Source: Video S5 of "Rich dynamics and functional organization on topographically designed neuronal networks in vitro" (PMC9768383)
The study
The authors grow primary rat embryonic cortical neurons on discs of PDMS (a silicone) that are flat (control) or moulded with relief about 70 µm high, shaped as parallel tracks or randomly placed squares. They record spontaneous activity over about two weeks and test what the surface shape does to network activity and functional organization.

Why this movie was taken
It is a long view of one whole 'tracks' culture (disc 6 mm in diameter; bands 300 µm wide, 300 µm apart) at day in vitro 14, with no stimulation mentioned. Neurons carry the calcium sensor GCaMP6s, delivered by virus under a synapsin promoter; brighter means higher calcium, that is, activity. Glia are present but not labelled. Single panel, grey-scale widefield fluorescence, low magnification. It covers 20 min at 40x speed; clock in seconds, top left; scale bar 0.5 mm. The file has about 400 distinct images among 1199 frames.

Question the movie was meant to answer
Where and when does spontaneous activity occur across the culture, how far does each event extend, and how do events compare with one another over 20 min?

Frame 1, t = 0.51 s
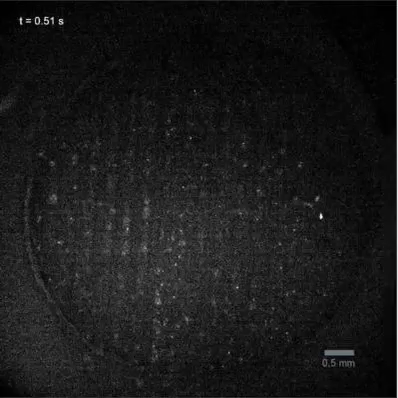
The culture is a living network of rat cortical neurons, with unlabelled glia among them, spread over a 6 mm silicone disc whose parallel raised bands and grooves can steer where cells settle and axons grow. In cortical cultures of this age, recurrent excitatory synapses typically let a little spontaneous firing recruit many neurons into a burst, which ends as synapses depress, adaptation currents build and inhibition acts. Spikes open voltage-gated calcium channels, and GCaMP6s reports the calcium that enters; because the sensor is slow, a burst appears as a glow lasting a second or more. The recording asks whether such events stay within a few tracks or engage the whole disc, and whether they repeat alike.

At this moment the network is nearly quiet, either between bursts or still clearing calcium after a burst that ended before the recording: only faint cell bodies and small clusters stand out from the background. Several of these line up in rows parallel to one another, suggesting that the relief has organized the cells along the tracks. One isolated spot toward the far side of the disc is far brighter than its neighbours; it could be a firing neuron, a damaged cell overloaded with calcium or fluorescent debris, and only its behaviour over time can tell.

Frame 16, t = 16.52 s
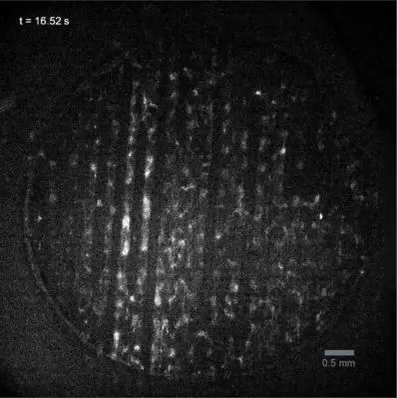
The network fires a burst that sweeps across nearly the whole disc. The disc is still quiet at 14.52 s; by 16.52 s GCaMP6s is bright along a pair of neighbouring rows and rising in neurons on both sides of them. A faster recording of these same seconds (0.2 s steps) resolves the order: tracks between the pair and the nearer rim brighten first, at about 15.4 s, then the pair at 16.0 s, then the next row at 16.2 s and the opposite half by 16.6 s. Activity therefore crosses more than 3 mm of tracks in about 1.2 s, most simply by recurrent excitation carried on axons that bridge the relief.

The pair is brightest, along several millimetres. The two rows lie about 0.3 mm apart, half the pattern's repeat, so they may be two edges of one band or groove. Their neurons may fire more spikes, be packed more densely or express more sensor; some stretches were already faintly visible at rest.

The faint cells of the first frame dimmed over about 8 s, as expected if calcium was still clearing after earlier firing. The isolated bright spot stayed nearly constant through lull and burst, which favours debris or a damaged cell over a firing neuron.

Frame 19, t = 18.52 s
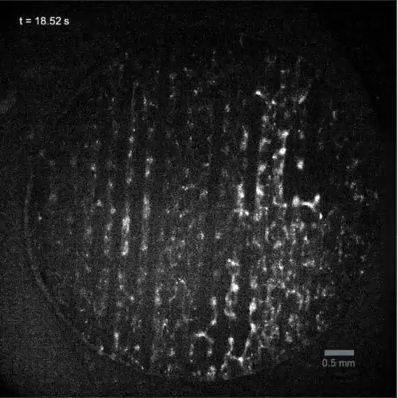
The opposite half of the network keeps firing after the rows that led have begun to recover. In the faster recording of these seconds its neurons first brightened at 16.4 to 16.6 s, only about half a second after the leading pair, but GCaMP6s there went on rising to a peak near 18.6 s, while the pair peaked at 16.8 s and had lost about half its signal by 18.52 s. About 2 mm across the tracks, neurons that were only faint are now the brightest in the culture, across several neighbouring tracks and along much of their length. Cell clusters joined by glowing strands, probably neurite bundles, light up together, some of them linked crosswise.

So the disc seems to hold at least two populations that start almost together but sustain their firing for different times. The far group's longer burst could reflect denser recurrent excitation, weaker inhibition or simply more spikes per cell. Burst fronts in flat cortical cultures usually travel tens of millimetres per second; here about 2 mm took 0.5 s or so, roughly 3 to 4 mm per second, which suggests that the relief makes crossing from track to track slow.

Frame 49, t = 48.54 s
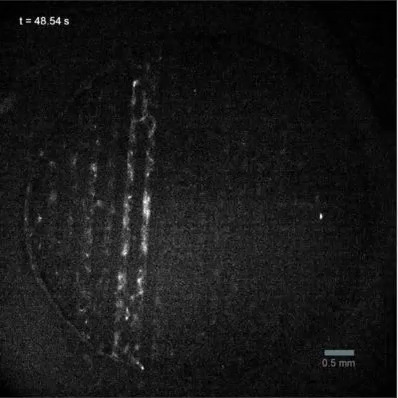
Neurons along the same two rows that were brightest in the last burst are firing again about 32 s later, so far with only their own side of the network. After the earlier burst GCaMP6s faded over several seconds as calcium cleared, cells beyond the disc edge glowed near 22 to 24 s, and apart from weak glows on the leading side near 22 to 24 s and 29 s the disc stayed quiet until 46.54 s. By 48.54 s both rows have lit over most of their length. In the faster recording, tracks nearer the rim brightened slightly first, at about 47.2 s, and the pair at about 47.6 s, the same order as before, so a rimward group probably seeded both bursts.

The opposite half has rested about as long, so lingering synaptic depression alone does not readily explain its silence; weak coupling across the relief fits better, though it could still follow late. A glowing strand crosses between the rows, probably a neurite bundle that helps them fire together.

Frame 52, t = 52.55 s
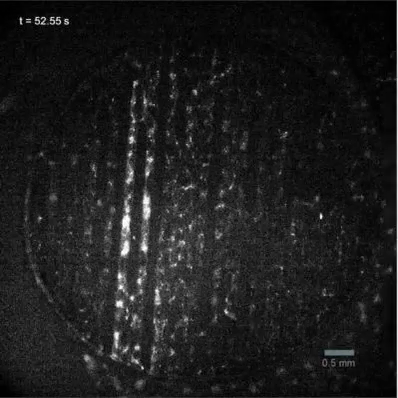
The rest of the network has now followed the leading rows. In the faster recording the next row brightened at about 49.4 s and the far tracks at 50.0 to 50.2 s, so this half ignited about 2 s after the pair, against about half a second in the first burst. By 50.55 s GCaMP6s was brightest close to the rows and fainter toward the far edge; by 52.55 s that half was already dimming, while neurons beyond the disc edge began to glow. The order rows, other half, outside cells is the same in both bursts, which favours recruitment over independent firing, probably across sparse axonal bridges that sometimes need sustained input before the second half ignites.

In the second half, glowing strands fade sooner than the compact, probably somatic spots, as expected if thin neurites clear calcium faster. The leading pair held a steady glow from 48 to 50 s and then roughly doubled, peaking at 51.2 s just after the other half ignited, so its neurons were probably re-excited by returning input. After the first burst they dimmed within 2 s, so the order repeats better than the delay or the duration.

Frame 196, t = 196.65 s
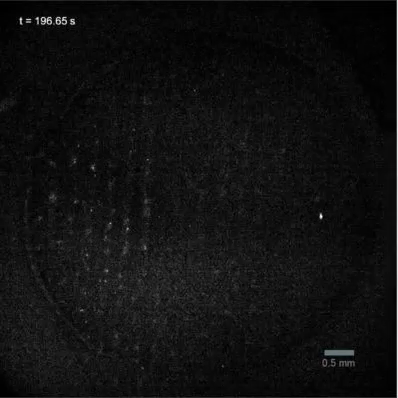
The network is quiet again after about ten further activations in 144 s, and they differ widely in extent. The inner pair fired alone near 66.6 and 78.6 s. Near 88.6 s the middle and far tracks fired most strongly, and the leading rim and its tracks followed about 3 s later. At 104.6 and 112.6 s only the leading side fired, strongest in the row next to the pair. Near 134.6 and 156.6 s the whole disc lit, the first time beginning on the leading side 2 s earlier.

Near 170.6 s the lead reversed: the border row just past the pair and the tracks up to about 1.7 mm beyond were already bright, and the pair peaked 2 s later. The far third stayed dark throughout, so activity stopped at a further weak link there. Two weak leading-side events followed, at 182.6 and 190.6 s; the scattered spots at 196.65 s are probably the second one's fading calcium.

Outside cells fired in sequence around the disc, beyond the far rim near 53 s and in the arc outside the leading side near 58 s; that arc also lit near 118.6 s after a leading-side burst.

The network thus contains several groups that combine differently from burst to burst, and "two halves" was too simple.

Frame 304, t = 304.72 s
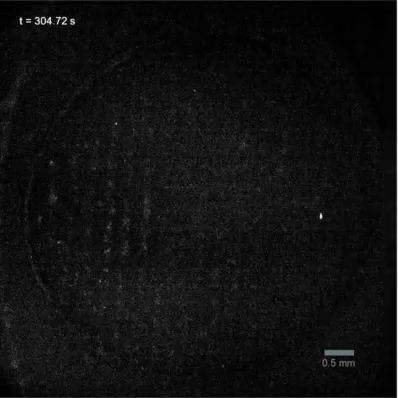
The network has returned to rest after a run of bursts in which its groups took turns. The leading side fired at 204.65 and 230.67 s, up to the innermost row of the pair, with the rim and outer tracks among the brightest and the rest of the disc dark. The far tracks, silent since about 162 s, glowed faintly at 236.68 s and by 238.68 s fired strongly together with the pair, while the outer leading tracks, which had just burst, stayed dark. The leading side fired again at 244.7 and 254.7 s as far-side spots faded.

Near 268.7 s the arc outside the leading rim glowed with the disc quiet; at 270.70 s more outside cells and the far edge of the disc were faintly lit, and by 272.70 s the border row, the far half and the pair fired. Activity may therefore have entered the disc from its far edge, though chance timing remains possible. At 290.7 to 292.7 s the leading side burst alone, strongest in the row next to the pair.

The border beside the pair stopped four leading-side bursts here but not activity coming from the far side, so crossing probably depends on direction and on which neurons are still adapted or depressed. The pair's faint glow at rest favours dense cells or strong GCaMP6s expression.

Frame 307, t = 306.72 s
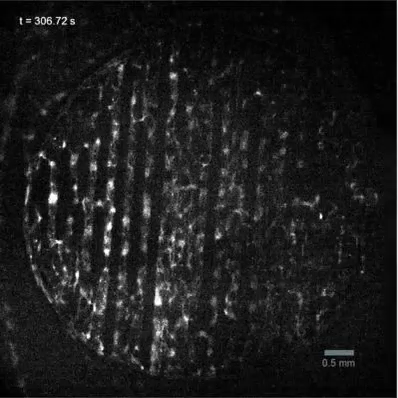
The whole disc has ignited. Within 2 s of rest, GCaMP6s brightened in neurons in every track on the leading side, past the border that stopped the leading-side burst at 290.7 to 292.7 s, and more faintly in scattered cells and strands almost to the opposite rim. Sparse axonal bridges therefore can carry activity across the disc in less than 2 s, unless the far side fired on its own at the same moment. The leading side had rested only about 14 s and the far half about 32 s, so the readiness of the receiving side, with refilled vesicle pools and decayed adaptation, may matter more for crossing than the rest of the side that leads.

The far side's dimmer signal could mean fewer spikes, sparser cells, weaker sensor expression or calcium still rising. The row next to the pair and the border row are among the brightest. Outside cells glow only weakly along parts of the rim.

As in the bursts near 134.6 and 156.6 s, every group takes part, but here no group is visibly late: the lag varies between bursts.

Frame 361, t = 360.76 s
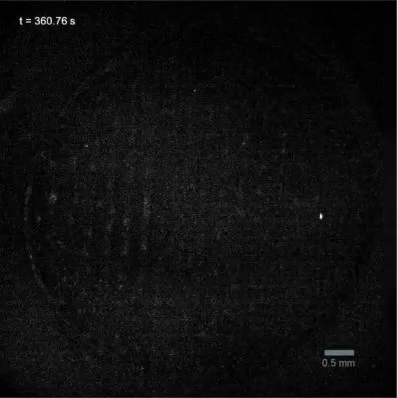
The network has settled again after three further bursts. Calcium from the previous whole-disc burst had largely cleared within 10 s. At 326.74 s the whole disc fired, most strongly on the leading side and along the border row, with outside cells beyond the far rim lit as well. At 328.74 s the far tracks were gaining while the leading side dimmed, and at 332.74 s the border row and the tracks beyond it lit again, up to a sharp edge beside the pair, which stayed faint. The far half therefore fired a second time within about 6 s without re-igniting the leading side, whose neurons were probably still adapted or synaptically depressed. The spots near the rim were its cell bodies still clearing calcium.

At 344.75 s the leading side fired alone, from the rim to the innermost row of the pair, and the weak glow along the rim at 352.76 s was its tail, gone by 360.76 s.

The strong far-side glow near 329 to 333 s makes sparse cells or weak GCaMP6s expression less likely as the main reason it looked dim at 306.72 s; fewer spikes or calcium still rising fits better.

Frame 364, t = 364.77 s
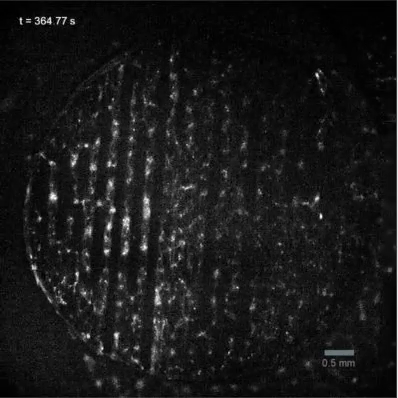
The network fires in sequence, leading side first. By 362.76 s neurons in all its tracks, from the rim to the innermost row, glow while the rest of the disc is almost at rest. By 364.77 s activity has crossed the border, and scattered neurons light to the far rim and outside the disc. Just past the border, one row was already faintly lit at one end before it brightened, so sparse axons there may form an early bridge.

Within the leading side, the rim and outermost tracks dim while some inner row segments hold or brighten. This fits ignition near the rim and spread inward, though longer firing in the rows would look similar.

On the far side compact, probably somatic spots dominate, with a few strands; their peak may have fallen between views.

The burst at 344.75 s filled the same leading side and stopped at this border for good. The same link therefore failed then and carried activity 18 s later, by which time the far half had rested about 30 s.

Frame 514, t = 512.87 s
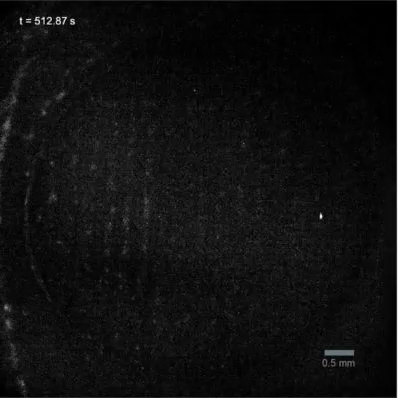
Neurons outside the disc are firing while the disc itself rests. From 510.87 s GCaMP6s glows in an arc of cells beyond the leading-side rim and in clusters hugging that rim, while the tracks stay near baseline. The disc last burst 14 s before the arc lit, so no fresh disc burst recruited these cells: this part of the surround can probably ignite on its own, with few axons crossing the disc edge there.

The disc had been far from quiet. The far half fired with little of the leading side at 376.77 s, the leading side at 384.8 s and again at the rim near 389 to 391 s, the pair weakly alone at 414.8 s, and the far half faintly, together with outside cells, at 426.8 s. The whole disc lit at 442.8 s, its middle band brightening 2 s later. At 470.8 s the leading side fired together with the arc, the pair outlasted the rim, and by 474.84 s the middle tracks had ignited, so crossing took about 4 s. At 494.9 to 496.9 s the leading side burst alone, the pair becoming very bright, yet activity stopped at the border.

Other outside cells, beyond the far rim and one end of the tracks, mostly glowed together with disc bursts, so the surround is not a single population.

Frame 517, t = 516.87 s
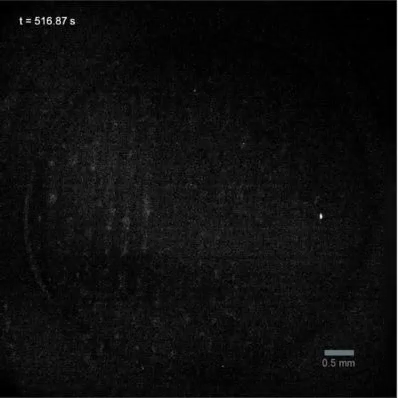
The neurons outside the disc have stopped firing, and the disc has not answered them so far. GCaMP6s in the surrounding arc and in the clusters hugging the leading rim fades together, mostly within 2 s and almost to background by 4 s, as expected once spiking ends and pumps clear the remaining calcium. This shared decline suggests that the two groups burst as one population.

On the disc, the rows and a few spots keep their faint resting glow and no track ignites within 6 s of the arc lighting, although earlier bursts crossed half the disc in about 2 s. Axons leading inward over the edge are probably too few to trigger it, or the disc was still refractory after its leading-side burst 20 s ago. The thin line along the rim outlasts the clusters, so it probably reflects dense cells or light scattered at the edge.

No disc activity was seen in the 14 s before the arc fired, so independent ignition of the surround remains the better reading.

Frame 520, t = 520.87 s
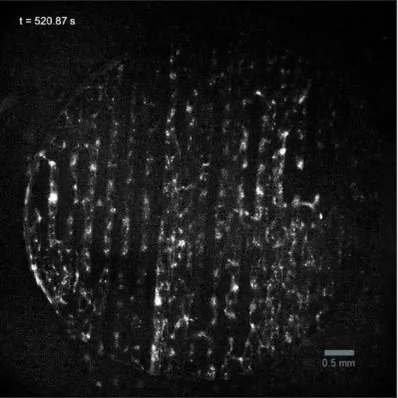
The whole disc has just fired and is already recovering. By 518.87 s, within 2 s of rest, GCaMP6s brightened in neurons of nearly every track on both sides. The far side glowed more strongly than at 306.72 s, so the weak links were crossed quickly; where firing began is unresolved. By 520.87 s most neurons have dimmed: diffuse glow and fine strands fade, while compact, probably somatic spots persist, along with the leading rim, its outermost track and one end of the border row. Firing has probably ended in most places.

Outside cells stay mostly dark, with only a few glowing close to the rim. The arc beyond the leading side, which burst 8 s before the disc, does not join; its neurons may still be refractory, with synapses depressed, or are simply poorly coupled to the disc.

The arc could have seeded this burst late, but its earlier flashes were followed by disc activity after anything from a few seconds to about 14 s, so coincidence is as likely. The rim line's strong flare shows active cells there, not just scattered light.

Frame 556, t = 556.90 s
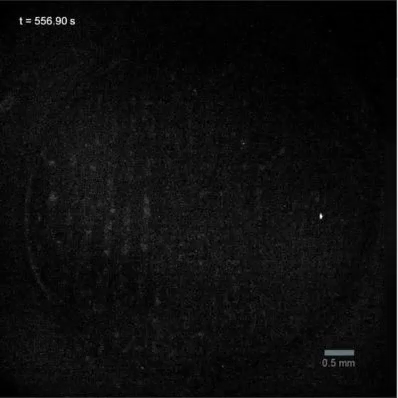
The network has finished its burst and rests, with no new ignition over 36 s. By 524.88 s GCaMP6s has left the fine strands and diffuse glow while compact, probably somatic spots persist on both sides, as expected if cell bodies clear their larger calcium load more slowly than thin neurites. By 532.88 s only traces remain, and from about 536.89 s the disc is near baseline, apart from the faint steady inner rows and the unchanging spot, again probably debris.

This is one of the longest silences so far, after one of the strongest bursts, which used nearly every group at once. The pause probably lets vesicle pools refill and adaptation currents decay while the network waits for enough spontaneous firing to ignite it. In disinhibited rat cortical cultures, depression and a slower adaptation of 2 to 8 s together account for such waits (PMC3795681).

The outside cells stay dark after the burst, so they gave no late answer to the disc. Most of the signal is gone within about 8 s, while traces lasted about 14 s after the burst was first seen, slightly longer than the 10 s estimated earlier.

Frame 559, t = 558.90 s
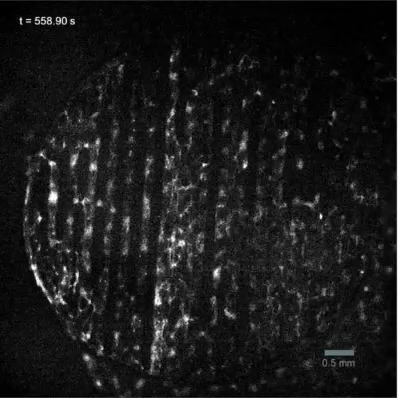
The whole disc ignites again, about 40 s after its last burst. Within 2 s of rest, GCaMP6s brightens in neurons on both sides, strongest along the leading rim, its outermost track and the border row, which glows over nearly its full length. Activity therefore either crossed the border quickly or arose on both sides almost together; the starting point is unresolved. Fine strands, probably neurite bundles, glow along with compact cell clusters, and because they cleared first after the last burst, this view probably falls near the peak.

The pause evidently sufficed for recovery, probably of vesicle pools and adaptation currents. The border row's strong firing fits a relay between the two sides, though dense cells there would also look bright.

Outside cells beyond the far rim and near one end of the tracks glow with the disc, but the arc outside the leading side stays dark despite over 40 s without firing. That weakens my refractory explanation for its earlier silence: the surround seems to contain cells well coupled to the disc and an arc that is weakly coupled to it.

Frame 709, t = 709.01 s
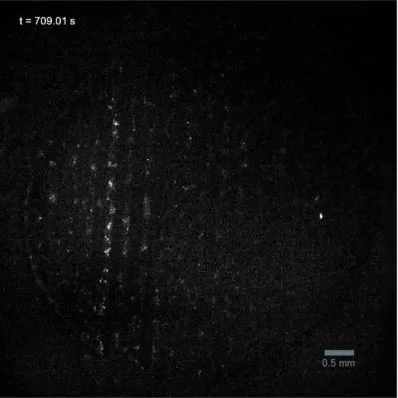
A burst is fading, and the last glow marks the row that fired hardest. At 703.00 s the leading side, the border row and part of the far tracks lit, the row beside the familiar pair toward the rim about twice as bright as its neighbours. By 709.01 s GCaMP6s remains mainly as a chain of compact, probably somatic spots along several millimetres of that row, while strands and diffuse glow are gone, so these are heavily loaded cell bodies clearing slowly and not a burst confined to one row.

About a dozen activations preceded it. The whole disc lit at 590.9, 641.0, 657.0 and 695.0 s. The leading side fired near 567 to 569 s, and at 610.94 s with the far tracks following 2 s later. At 628.95 s the far half fired first and the pair followed at 630.95 s. At 667.0 s the pair, the border row and the tracks to about 1.6 mm beyond burst strongly, with the outer leading tracks dark, and the pair glowed weakly alone at 677 s. Subsets therefore recombine, with either side leading.

Near 685 s the outer arc glowed with the disc at baseline, 8 s after the weak pair event and 10 s before the next burst, which again suggests its own rhythm.

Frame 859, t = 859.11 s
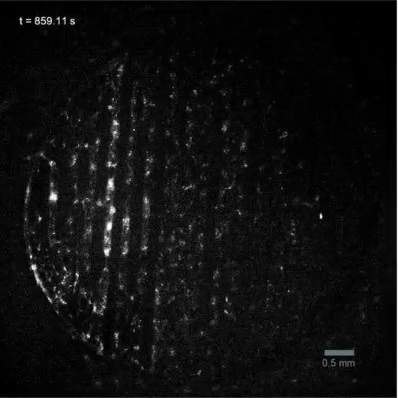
The disc is already fading from a burst that peaked at 857.11 s, strongest on the leading side. GCaMP6s was brightest then along the rim and in the row beside the familiar pair, with fine strands near one stretch of rim and weaker signal on the far side; by 859.11 s that row and the rim persist while mostly compact spots remain beyond the border. At rest the row glows no more than the pair, so expression or density alone does not readily explain its strength; its neurons probably fire more.

The far half had begun this sequence: it and the border row fired weakly at 851.11 s and the pair at 853.11 s, then outside cells lit around much of the rim at 855.11 s, before the leading side flared. Whether the first event triggered the second is unclear.

Earlier the leading side fired at 721.0 s and at 747 to 749 s, each time after the pair had glowed 4 s before. From 773.05 s the pair glowed, the border row, far half and pair fired at 775.05 s, the outer leading tracks joined at 777.05 s, and the border row flared again at 779.05 s: the most sustained whole-disc burst so far. The spots near 785 s were its tail. The whole disc fired once more at 811 to 813 s, after which it rested almost 40 s.

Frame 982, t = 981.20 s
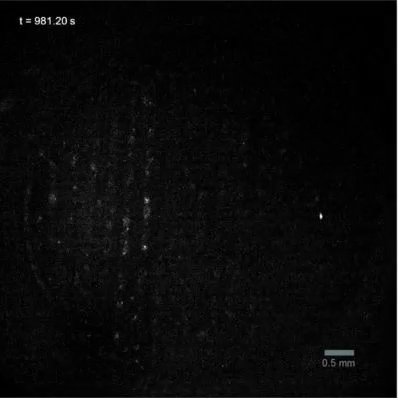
The leading side and the far half have burst in turn, and the network is now near rest. The leading side fired at 879.1 s in every track, with crosswise strands, up to the innermost row of the pair, and again more weakly at 895.1 and 903.1 s, with everything beyond dark. At 911.15 s the border row and far half fired with only weak leading-side glow, and at 919 to 921 s they fired again with leading rows near rest apart from faint activity in the pair. At 955.2 s only the border row and nearby tracks lit weakly. At 973.19 s the pair and the outer leading tracks fired, the row between them less, and nothing crossed. The faint pair at 981.20 s is the tail of that burst.

The gap between the pair and the border row is therefore probably a stable weak link that carries some bursts and not others, in both directions. The border row belongs to the far half, whether or not it also acts as a relay.

The outer arc glowed at 901 s and near 957 to 961 s. The first time the nearby outside cells and the leading side lit 2 s later, the second only faint disc spots accompanied it, so its relation to the disc stays loose.

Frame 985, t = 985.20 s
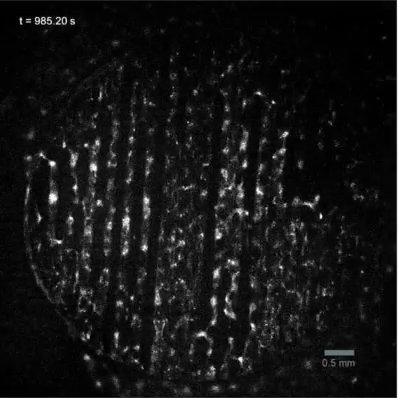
The whole disc ignites, and this time the burst starts near its middle. From near rest at 981.20 s, GCaMP6s first brightens by 983.20 s in the border row, the band beside it and tracks up to about 1.5 mm beyond; the familiar rows rise only slightly, and the leading rim and far edge stay quiet. By 985.20 s neurons fire in tracks out to both sides, including the rim about 2 mm away, and cells outside the disc glow weakly.

Recurrent excitation has therefore probably crossed the weak link from the border row toward the leading side. The pair had burst with the leading side about 10 s earlier, so its neurons recovered quickly enough to be recruited again. Its lingering calcium at 981.20 s does not show that it seeded this burst, and gaps of 2 s hide the first neurons to fire. Where the burst began, the signal is still higher than 2 s before, though compact spots now stand out more than diffuse glow.

The middle tracks were also first near 170.6 s and the far half near 629 s, so either side can lead and the link works both ways.

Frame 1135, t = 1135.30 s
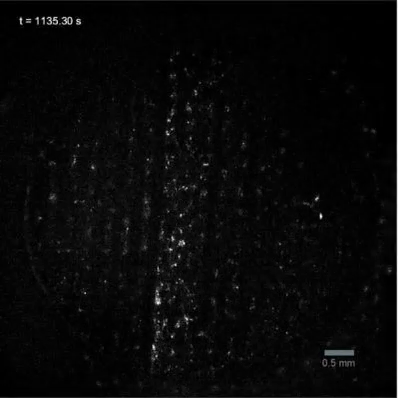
A burst that crossed the weak link is fading, leaving its strongest row visible. At 1129.30 s the leading side lit moderately; at 1131.30 s the border row and the band beside it fired strongly, with weaker far tracks and outside cells beyond the far rim. By 1135.30 s GCaMP6s remains mainly as compact, probably somatic spots over about 5 mm along the border row and band but only about 0.7 mm across, so this narrow strip is residual calcium in the most heavily loaded cells, not a contained event.

After the burst at 985.20 s the far half and the pair fired at 1003.2 s, the leading side joined from 1007.2 s, strongest at the rim at 1009.2 s, and the far tracks peaked again at 1011.2 s. The leading rim and its tracks fired alone at 1021.2 s, the border row, far half and pair at 1037 to 1039 s, the whole disc at 1057.25 s, whose tail was the scattered spots near 1061 s, the leading side alone at 1075.3 s, and the leading side at 1111.3 s with the middle and far tracks following 2 s later.

Whole-disc events within 24 s of each other argue against a long rest being needed to cross the link. At 1111 and 1129 s the leading side led, at 1003 s the far half with the pair.

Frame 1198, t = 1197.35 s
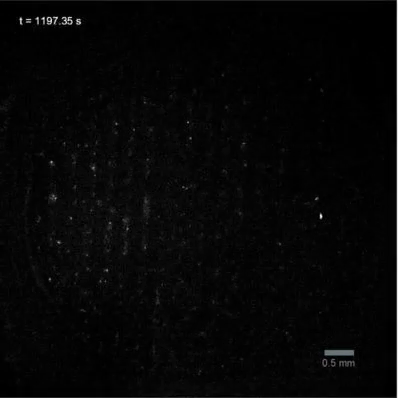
The network returns to rest after a series of bursts that used different parts of it. Near 1143 s only the arc beyond the leading rim glowed. By 1149.31 s the leading side and the border row fired together, with weaker far tracks. At 1165.33 s the border row and the band beside it burst almost alone; 2 s later they had faded to compact spots and the familiar pair glowed along almost its full length, while the leading tracks nearer the rim stayed dark. Activity therefore crossed the weak link from the border row into the pair and stopped there.

By 1175.33 s this had nearly faded, so the burst at 1177.33 s was a new one: the rim and its tracks were brightest, crosswise strands included, the pair moderate and the border row dark. A weaker leading-side event at 1189.34 s was followed 2 s later by scattered spots on the far side, and the small spots at 1197.35 s are their remaining calcium.

The pair probably sits between two weak links and can join either neighbour, so the leading side, like the far side, contains groups that can fire separately, as the lone firing of the pair earlier already suggested.

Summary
Rat cortical neurons on this tracked disc form loosely coupled groups. Recurrent excitation probably ignites a group; synaptic depression, adaptation and inhibition probably end its burst, and GCaMP6s fades over seconds as calcium clears (traces lasted about 14 s after 518.87 s). Weak links, probably sparse axons across the relief, decide how far activity goes.

Activations recur roughly every 16 s. The first began in tracks near the leading rim and crossed more than 3 mm in about 1.2 s, the far half then firing longer than the rest; in the second, the far half followed the inner pair by about 2 s. Later bursts filled only the leading side (104.6, 230.67, 496.9, 879 s), mainly the far half (332.74, 919–921 s), the inner pair alone (66.6, 78.6 s), or the whole disc (134.6, 306.72, 518.87, 558.90, 775–779 s). Either side led: the leading side at 362.76, 1111 and 1129 s, the middle or far tracks at 170.6, 629 and 983.20 s. At 1165–1167 s activity passed from the border row into the pair and no further. The outer arc glowed while the disc rested (512.87, 685, 901 s). By 1197.35 s the network was nearly quiet.

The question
Largely answered at 2 s resolution. I count about 65 to 70 activations in 20 min, median interval 16 s, from 6 to about 40 s (up to 54 s under the strictest count). About half reached both sides of the border beside the inner pair, about 27 stayed on the leading side or its pair, and three or four stayed on the far side. Narrow strips at 709.01 and 1135.30 s were fading remains of wider bursts. Events recur along the same rows and borders yet differ in leader, extent and lag, so they are variable combinations of recurring groups rather than one stereotyped burst. In related work flat cultures burst quasi-periodically as a whole, while patterned ones vary in burst size, with local and global events coexisting at 7–14 days (PMC12339894). After 120 s most starting points are hidden within 2 s steps, weak events depend on the threshold, and the background fades about fourfold. A single tracks culture cannot show that the relief causes this pattern.

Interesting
1. Activity repeatedly stops between the innermost familiar row and the border row, yet has crossed in both directions (364.77, 985.20, 1167 s). This suggests a weak two-way link, from sparse axons or local inhibition. The border is fairly certain, the cause is not. Axon staining, stimulation of either side, and partial GABA-A block would separate these.

2. The surround is not one population. Outside cells beyond the far rim and one end of the tracks lit with or within 4 s after a disc burst in 84–90% of their events (about a third expected by chance), whereas the arc beyond the leading rim did so hardly more than chance (45%) and did not predict the next disc burst. The arc probably has its own rhythm, with few axons crossing the rim. I am fairly sure. Cutting the rim connections would test this.

3. Compact spots outlast fine strands after bursts (520.87–532.88 s), so the last glow marks the rows that fired hardest, as at 709.01 s after 703.00 s. Cell bodies probably clear calcium more slowly. I am fairly sure that the strips are residue, less sure of the cause. Simultaneous electrode recording, or a soma-targeted sensor with faster imaging, would test it.

